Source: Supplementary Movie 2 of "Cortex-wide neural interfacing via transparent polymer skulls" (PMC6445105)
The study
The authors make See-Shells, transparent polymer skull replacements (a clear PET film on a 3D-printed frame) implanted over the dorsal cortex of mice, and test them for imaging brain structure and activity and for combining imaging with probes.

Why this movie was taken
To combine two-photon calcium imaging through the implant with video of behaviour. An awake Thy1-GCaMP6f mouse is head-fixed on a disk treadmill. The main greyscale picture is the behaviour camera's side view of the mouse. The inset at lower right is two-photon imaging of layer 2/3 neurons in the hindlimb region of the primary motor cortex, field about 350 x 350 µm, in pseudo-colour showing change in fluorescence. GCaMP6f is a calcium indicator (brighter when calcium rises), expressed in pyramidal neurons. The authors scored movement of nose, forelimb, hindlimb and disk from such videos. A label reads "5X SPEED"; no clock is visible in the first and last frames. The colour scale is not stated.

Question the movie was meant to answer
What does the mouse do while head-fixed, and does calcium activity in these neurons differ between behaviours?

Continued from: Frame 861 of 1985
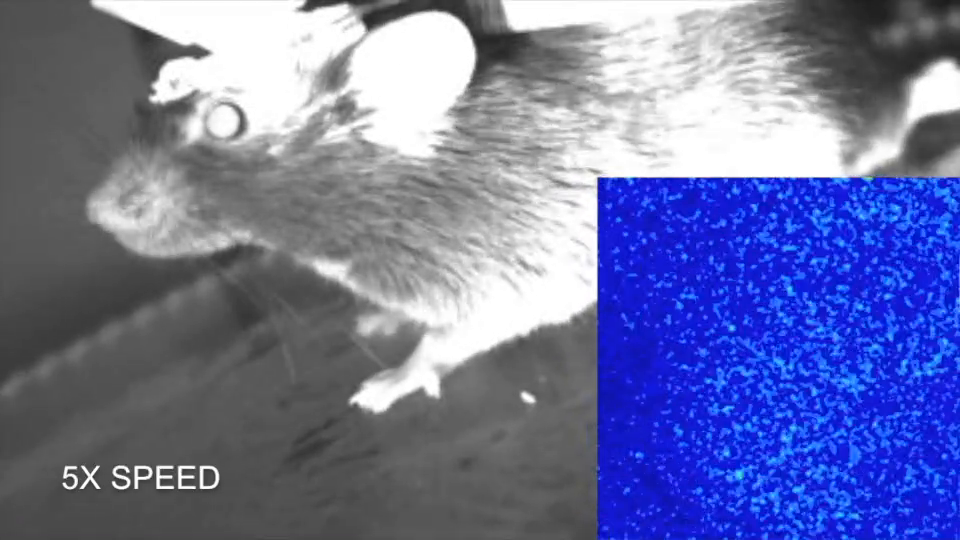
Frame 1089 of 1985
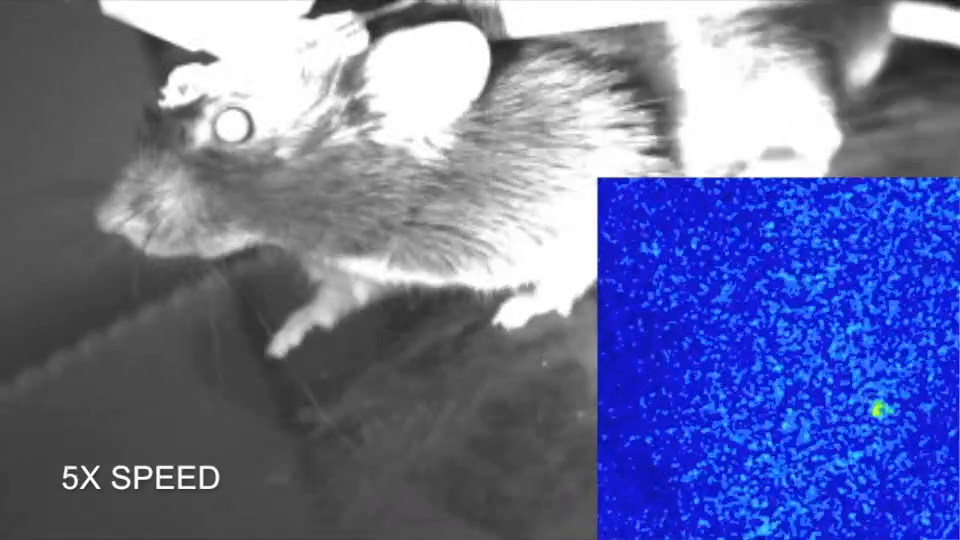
The mouse goes from quiet stance through another backward push into forward running, and hindlimb-area neurons are recruited one after another. After a long stillness, the edge spot and diffuse signal rise while the body barely moves. The forepaws then step alternately as the disk creeps toward the head, further than in the earlier push. During the last second or two of this push a soma-sized spot appears, followed by a close neighbour about 30 µm away. The disk then reverses toward the tail and the trunk stretches, gathers and hunches repeatedly, as in forward stepping.

The neighbouring pair is brightest around the reversal and early in running. A third cell and a spot on the opposite edge join, and the first-bout neuron follows, becoming strong by the end as the pair fades. Signals lasting many seconds mean renewed spiking, since one GCaMP6f transient fades within a second. So the backward push can recruit cells, though not the first-bout neuron, which waits for running. This could reflect gait, effort or time since onset; command, limb feedback and arousal remain inseparable, and the hindpaws are mostly hidden.

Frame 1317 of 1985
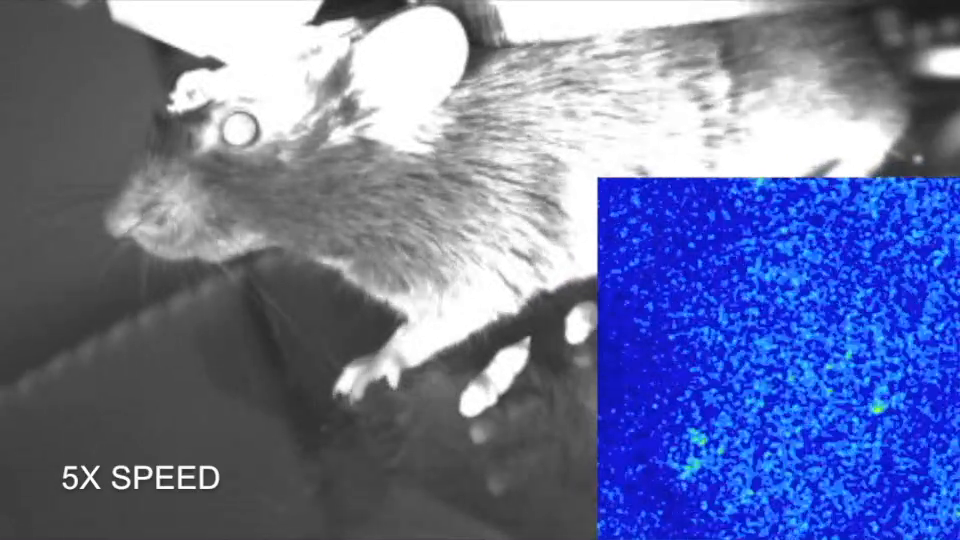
The mouse finishes one running bout, stands still for about 20 seconds and starts another, and different neurons are active in running, settling and standing. As the first bout ends, pellets on the disk, probably faeces, travel toward the tail and slow, so the stepping is forward. The near forepaw reaches ahead in the same way as the second bout begins, and the pellets again move toward the tail.

The first-bout neuron stays active while the mouse runs, and the second neuron joins it. Both fade as the disk slows, when two other soma-sized spots flash together for about a second. The second neuron glows again just after the paws stop. During the stance, a cell on the sparse side of the field switches on and stays visible for about 9 to 12 seconds, so rest is not silent. The first edge spot and a diffuse rise then begin 4 to 5 seconds before the limbs visibly move. With stepping, the neighbouring pair lights first and the first-bout neuron returns after it, the same order as in the bout before. That repeat argues for an organized recruitment, though slow feedback or rising arousal could also order the cells.

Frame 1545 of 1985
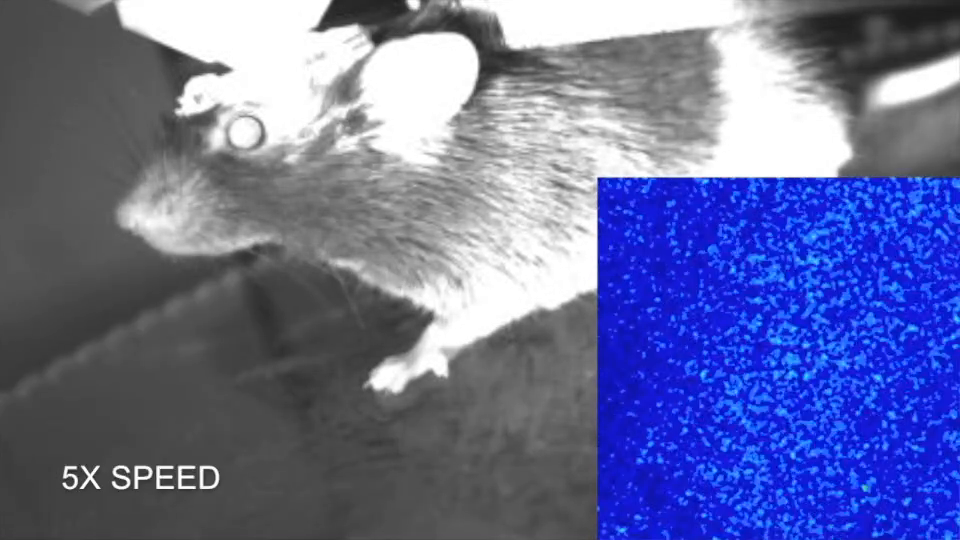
The mouse completes its running bout and settles into a still stance; two hindlimb-area neurons stay active through the running, and another appears only as the mouse settles. The pellets are carried out of view toward the tail, and the near forepaw, trunk and rump cycle through repeated reaching, hunching and stretching. Stepping then slows and the mouse stands with its near forepaw planted.

The first-bout neuron fires throughout most of the bout, and the second neuron becomes equally bright in its later half. The first fades before the steps end and the second lasts a few seconds longer, as in the previous bout. Since one transient fades within a second, both must spike repeatedly. As the paws come to rest, a soma-sized spot elsewhere lights for about 2 seconds and glows faintly again during the stance, so it may follow stopping or posture rather than stepping. The running cells are silent through the last several seconds.

The tissue shifts sideways by less than about 1 µm on average between rest and running, so cells are not being carried in and out by lateral brain motion, though shifts in focus remain possible. Command, feedback and arousal are still inseparable.

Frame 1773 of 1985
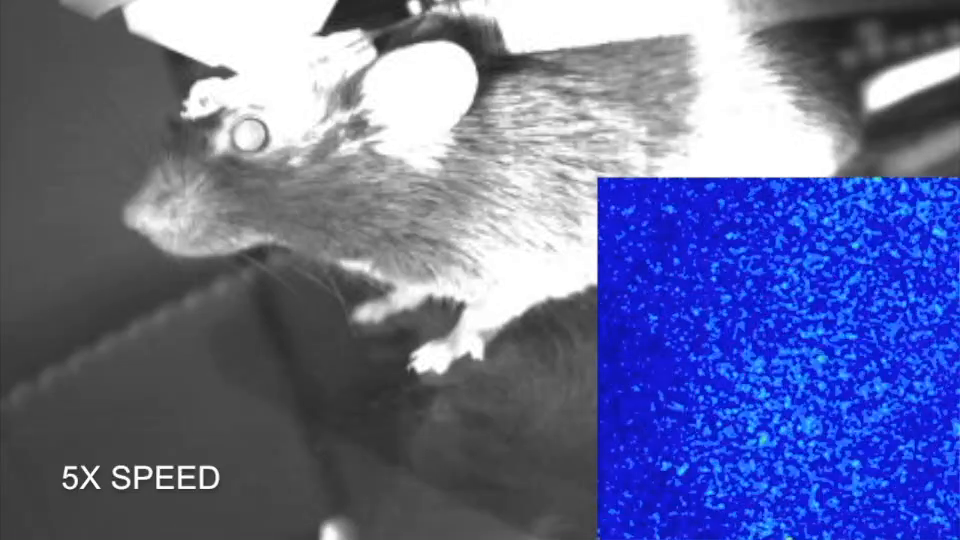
The mouse breaks its stance with another vigorous bout, then settles, and hindlimb-area neurons take turns from before the movement until after it. Diffuse GCaMP6f signal rises about 5 to 6 seconds before the limbs visibly move, and the first edge spot brightens about 2 seconds into that rise. The forepaws then reposition, the trunk and rump shift strongly and the disk turns. Late in the bout a speck on it moves toward the tail, so at least that part is forward stepping.

As movement begins, a mid-field cell flashes and one of the neighbouring pair lights. The first-bout neuron follows some seconds later and stays active through the vigorous stepping, while the spot on the opposite edge comes and goes. When the paws settle, all of these fade and a different soma-sized cell below the middle of the field switches on. It is still visible at the end, after several seconds of stance. It shares the site of the faint spot seen at rest after the first backward push.

This is the third bout with the order edge spot, then pair, then first-bout neuron. Repetition makes a true sequence, and preparatory input or rising arousal before movement, more plausible. Hidden hindlimb movement could still precede what is visible.

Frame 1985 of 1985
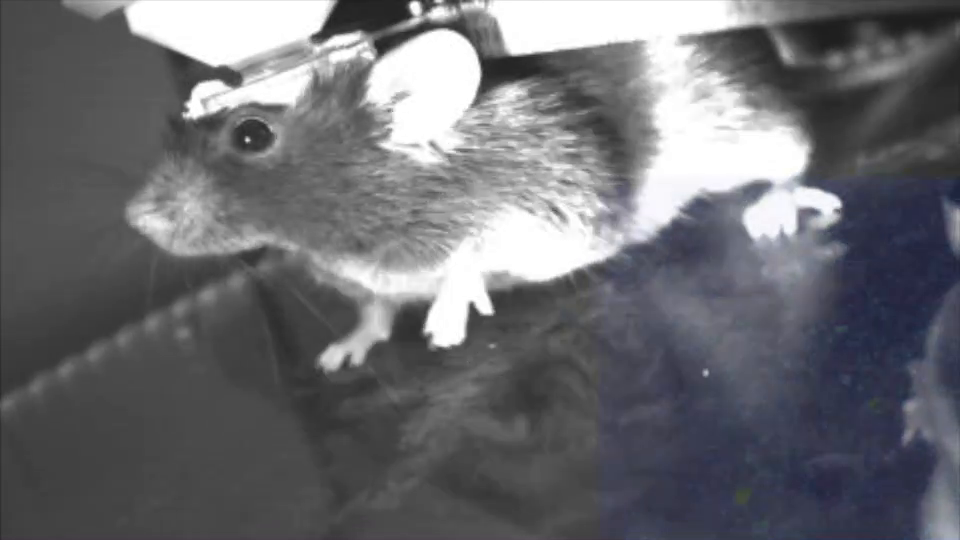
The mouse stays still, runs forward once more and settles, and hindlimb-area neurons mark both rest and movement. The cell that switched on as the last bout ended stays visible for another 12 to 14 seconds of stance, so it spikes repeatedly at rest, then falls silent. Diffuse signal rises and the edge cell lights about 1 to 2 seconds before the rump first shifts. As the mouse runs, with pellets carried toward the tail, one of the neighbouring pair lights first, together with a third cell that outlasts it. The first-bout neuron is only briefly and weakly active, so it is not obligatory for forward stepping.

As the trunk gathers and the paws settle, two cells brighten together at sites that flashed as an earlier bout slowed, which suggests a link to stopping. In the closing moments the inset fades out over the same continuous video, so the hindpaw becomes visible. It stays planted while the trunk gathers over it and the near forepaw lifts. The first-bout neuron and the third cell are active then, so neither needs the visible hindpaw to step.

Overall, forward running recruits several cells in a partly repeated order, while a few others are active mainly in settling or stance. Command, feedback and arousal remain inseparable.

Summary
Layer 2/3 pyramidal neurons in hindlimb motor cortex integrate sensory, cortical and thalamic input and drive layer 5 output. GCaMP6f reports their spiking through calcium entry. The recording is one continuous clip with the inset faded in and out. The mouse moves at the start, pauses briefly (201–229) and runs until about 309; sparse soma-sized spots light in movement and fall silent in the pause. It then stands quietly until about 757 with small snout movements and little cellular signal. Three backward pushes follow, at about 765–773, 845–861 and 973–1005, with stillness between. From about 1009, four running bouts alternate with stance: 1009–1160, 1297–1450, 1593–1740 and 1877–1945. Debris on the disk shows forward stepping in at least part of each. About a dozen fixed sites, each roughly 15 µm across, become active. Some fire while the mouse runs, others as it settles or stands. At an assumed 25–30 frames per second, the 1,800 frames of recording span about 5 to 6 minutes of real time.

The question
The movie answers this partly. The mouse stands, moves its snout, pushes backward and runs forward. Calcium activity differs between these: the long stance from 410 to 735 has one faint possible cell event, whereas each forward bout recruits several cells. The neuron that is bright at 189, 257, 1089, 1393 and 1677 is silent in the long stance and in the backward pushes, and only weak in the last run. Small facial movements recruit little. Rest is not silent later on: one cell is active in stance at about 1205–1260 and another at 1745–1845, each for roughly 10 to 20 seconds. Sideways tissue shift between rest and running averages less than about 1 µm, so lateral brain motion does not explain the spots; focal shifts could still contribute. Separate nose, forelimb, hindlimb and disk responses cannot be assigned, because movements overlap and the hindpaws are mostly hidden.

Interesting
First, cells join running in a similar order. In the bouts from 1009, 1297 and 1593, an edge cell comes first, then a neighbouring pair or one of its members, then the neuron described above. A further cell tends to last later, and others light at settling (1145–1153, 1445–1457). In the fourth bout the edge cell and one of the pair again lead, but the main neuron is weak. A sequence of planning, stepping and stopping cells could do this, as could slow feedback or arousal. Confidence is moderate. Many bouts with hindlimb tracking would test whether the order holds, and blocking limb sensory feedback could separate command from feedback.

Second, diffuse signal and the same edge cell rose before visible movement five times (745, 969, 1273, 1573, 1873), by about 1 to 6 seconds, but not before the run at 233. Preparatory input or arousal could cause this; so could hidden hindlimb movement, or an error in aligning the two videos. Confidence is low to moderate. Hindlimb muscle recordings, pupil size and a calcium-independent fluorophore would separate these.

Third, backward and forward movement recruited different cells. The first two backward pushes lit no clear cell during the push, the third lit one or two of the neighbouring pair just before the disk reversed, and forward running added others. In other work, head-fixed mice with striatum and motor cortex inactivated could still run forward but not backward rhythmically with their forelimbs (PMC12269160), so weak activity here need not mean that cortex is unneeded; the cells involved may lie elsewhere. Confidence is low, because effort and duration also differed. A motorized treadmill run in both directions at matched speed would test this.

